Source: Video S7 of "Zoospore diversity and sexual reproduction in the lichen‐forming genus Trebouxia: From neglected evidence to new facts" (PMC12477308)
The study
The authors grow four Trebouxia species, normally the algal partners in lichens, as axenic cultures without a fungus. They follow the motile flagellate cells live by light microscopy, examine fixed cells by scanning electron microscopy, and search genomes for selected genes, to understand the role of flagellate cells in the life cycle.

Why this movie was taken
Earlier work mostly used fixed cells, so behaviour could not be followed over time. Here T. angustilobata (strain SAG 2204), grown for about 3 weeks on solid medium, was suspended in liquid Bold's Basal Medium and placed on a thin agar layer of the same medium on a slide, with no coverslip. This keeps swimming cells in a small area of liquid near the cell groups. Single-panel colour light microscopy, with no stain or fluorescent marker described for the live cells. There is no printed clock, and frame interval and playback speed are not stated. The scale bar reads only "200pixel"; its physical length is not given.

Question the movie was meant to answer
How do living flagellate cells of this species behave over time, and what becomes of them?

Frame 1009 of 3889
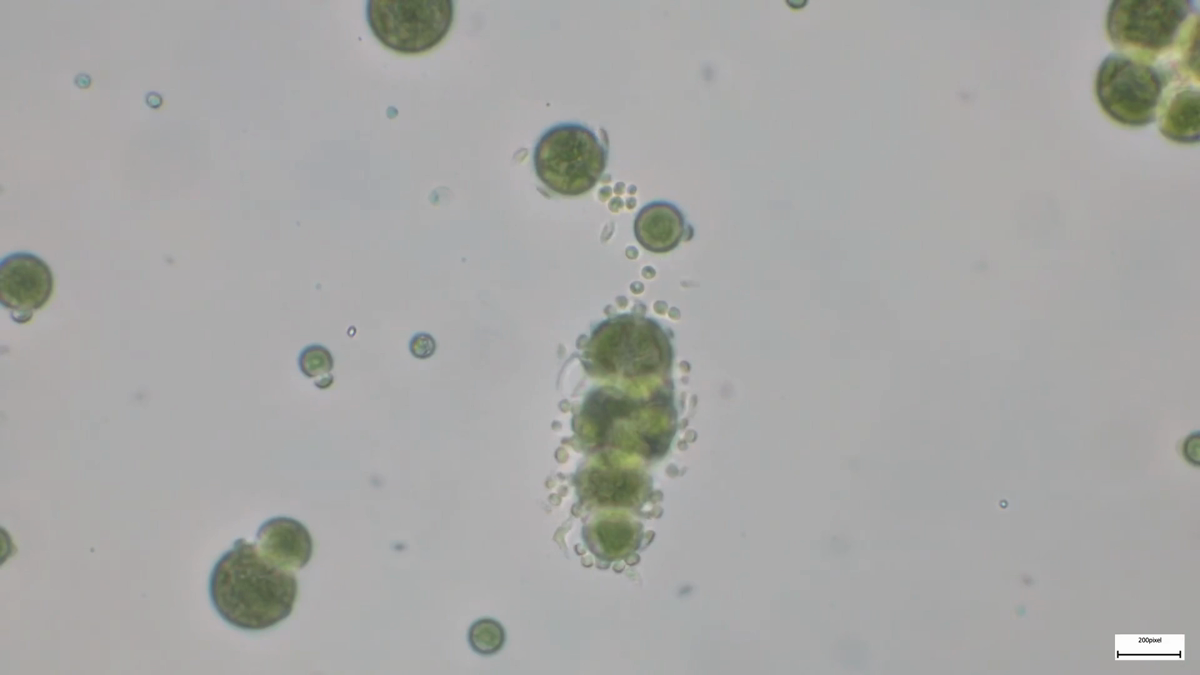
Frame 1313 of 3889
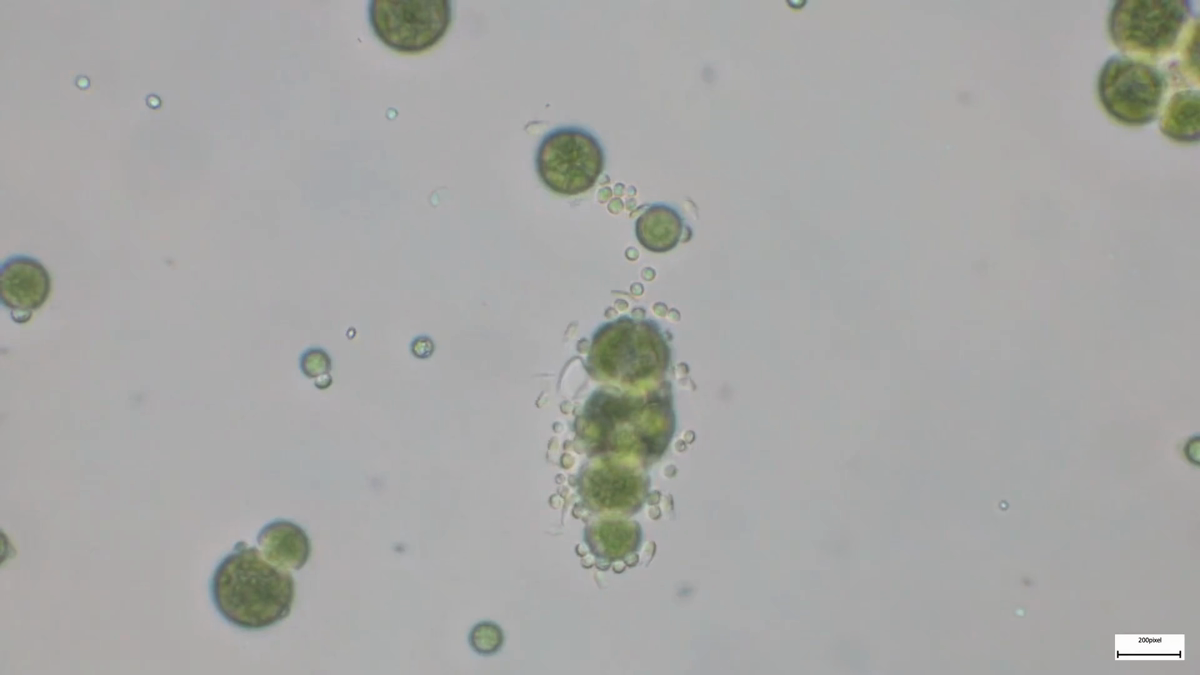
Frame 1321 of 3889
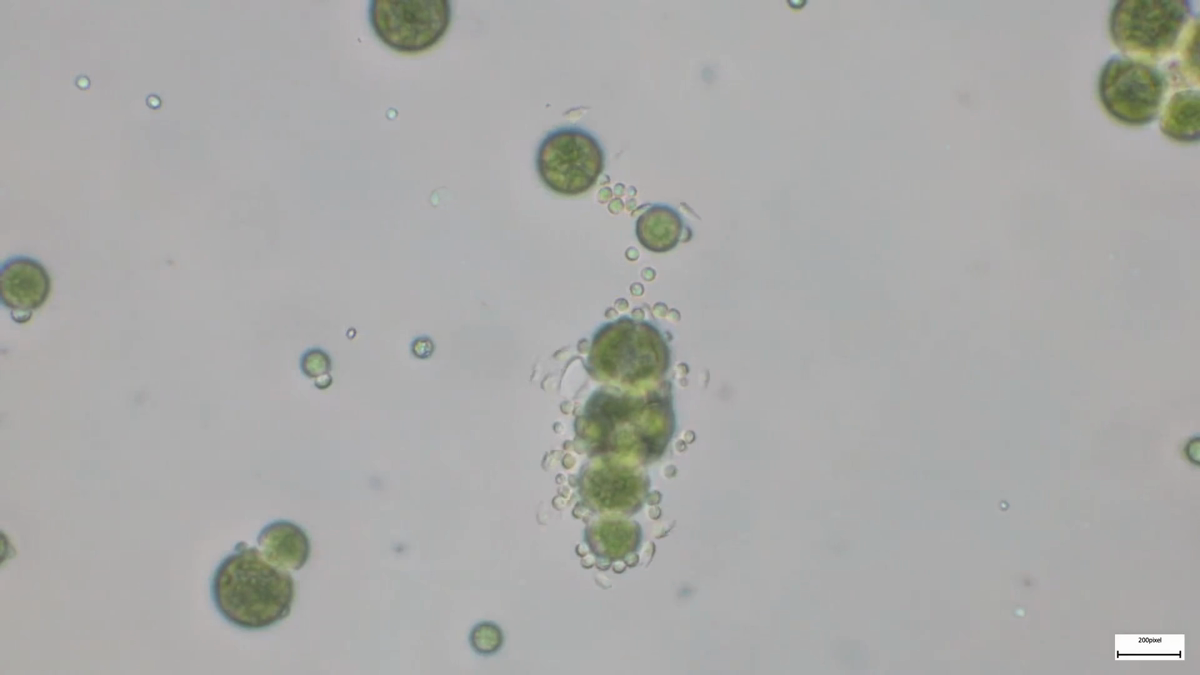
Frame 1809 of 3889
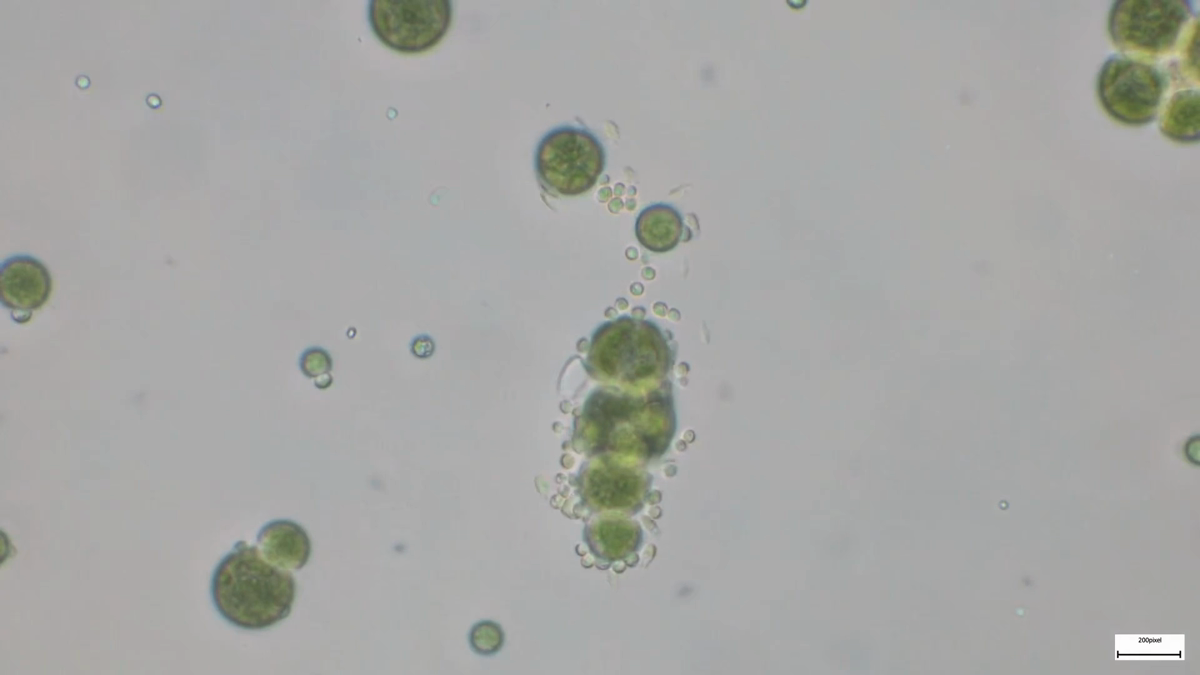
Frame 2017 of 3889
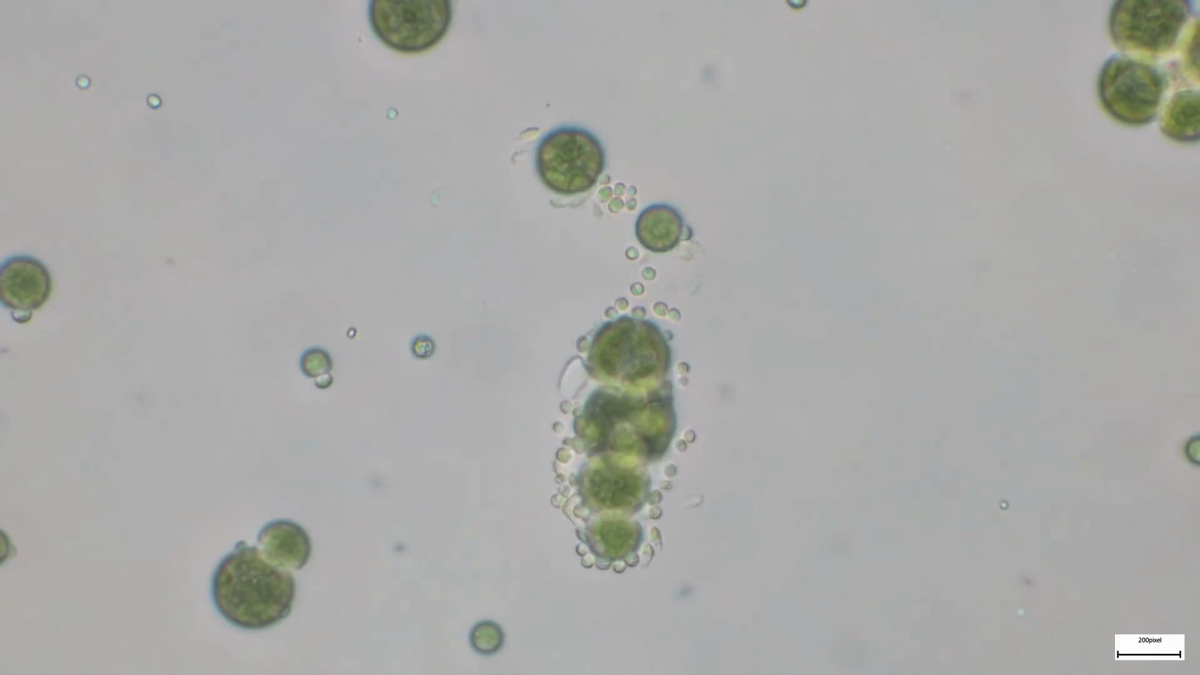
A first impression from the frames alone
A V-shaped double body stays joined and pivots but does not finish merging. Seen in closer views while taking the notes: a body nearly twice a swimmer's length, pale at both ends and pigmented at the bend, opens and closes its arms and turns as one unit. It is followed without a break from about frame 2899; earlier sightings are separated by hidden intervals. Inference: two gametes joined at their rear ends would have flagella at opposite ends, which would explain turning more than travelling. The stalled state is unexplained: it could be a slow stage, a blocked or incompatible fusion, or an incompletely divided daughter pair.

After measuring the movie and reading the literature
A second joined gamete pair, not visibly merging
Beside the mating pair the authors followed, a second V-shaped body, about twice as long as one swimmer and greenest near the bend, turns as a unit without shortening; it is probably two gametes joined tail to tail, but the movie cannot show that they were stuck.

What could not be tested comes first: flagella, membranes and nuclei are not resolved, the joining was not seen, and the movie ends before the body's fate. The colour test came out ambiguous.

The body itself is real. On the lower-left flank lies a V with two pale tapering arms that opens, closes and turns as one piece. Its arms sum to 54.3 +/- 3.4 px in seven early frames and 53.6 +/- 3.4 px in nine late frames, against 25.1 +/- 3.2 px for single swimmers: two swimmers long, with no shortening between windows. Drift is below 1 px and no frame is repeated.

Single swimmers carry their green body toward one end. Joined by those ends, two would be pale-green-pale. Greenness along the V peaks in the middle third in 14 of 16 frames and falls to background at the tips. Against a simple pair, the green is unequal between halves, and 5 of 7 singles also peak centrally, so two chloroplasts are not demonstrated. The source paper reports this junction in this species: fusion begins at the posterior ends, flagella on the same or opposite sides. The best reading, at about 0.72, is a second mating pair in Video S7 that the authors did not mark; their arrowheads follow another pair.

The stall is weaker. The authors' successful pair, one case, is still notched at frame 1401, loses the notch by about 1751-2101 and is round by about 3221-3361. Fusion here is slow on the scale of the movie, though this pair already had parallel arms at frame 1 and does not time the open V. The V is clear for about 180 frames early and 680 late. Between them it is often hidden and another elongated body is present, so there may be two Vs. If there is one, it kept full length for about 3,000 frames.

Opposite-ended bodies in S5 and S6, one each, round up; the S6 one goes from 22 px to 14 px by frame 2296. Both were compact from frame 1, so no movie opened times the open V, and none of the four shows an open V that persists.

Failed division keeps about 0.15: the V emerges already elongated from the cleft, and the absence of doubles at release in S1 is weak evidence from another species. Searches found nothing closer than the source.

Verdict: one unannotated, probable further example of a fusion mode the paper already describes. Arrest is a hypothesis.

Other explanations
1. Incompletely divided daughters or an abnormal double swimmer: about 0.15. For: no shortening; unequal green along the V; it emerges already elongated from the cleft at about 722-743. Against: same kind of junction as documented fusions; no double swimmer recognised at release in S1 (another species, weak).
2. Two cells adhering without membrane fusion, or an incompatible pair: about 0.10. For: constant length. Against: green continues across the bend; the successful fusion in the field is also slow. Cytoplasmic continuity untested.
3. One flexible swimmer or chance overlap: about 0.03. Against: 2.1 times the length, joint turning over hundreds of frames.
These and the best explanation sum to 1. Separately, and compatible with any of them, early and late Vs being different bodies: about 0.4; this would remove the claimed long stall.

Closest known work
PMC12477308 (opened; source, and nearest known): same species, posterior junction, both flagellar orientations. Left as new: one further, unmarked V-shaped body in S7 that keeps full length while the marked pair rounds up.
PMC12835649 (opened in passages): protocol paper for the method; mentions gamete fusion and recording above 25 frames/s; nothing on incomplete pairs in the passages read.
PMC9726906 (not opened; opening lines only): position of the mating structure in Chlamydomonas gametes.
PMC8289870 (not opened; opening lines only): HAP2 fusogen activation, a lead on arrest between adhesion and fusion.
Waren 1920 and Ahmadjian 1960: cited by the source for the two orientations; not accessible.

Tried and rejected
Flagella at the tips: not resolvable at 1200 x 675. Physical time: no clock; the protocol's advice of more than 25 frames/s suggests minutes, not certain. Linking early and late Vs across 1065-3200: failed through hiding and a second elongated body. Seeing the pair form or leave a mother cell: not seen. Colour profile as a test for two green halves: inconclusive, green unequal, and 5 of 7 singles also peak in their middle third. Activity maps: helped in S5 and S6, not in S8. Search for an open V in closer views of S5, S6 and S8: none convincing. Automatic segmentation not attempted beside the dense cells; lengths are by hand.

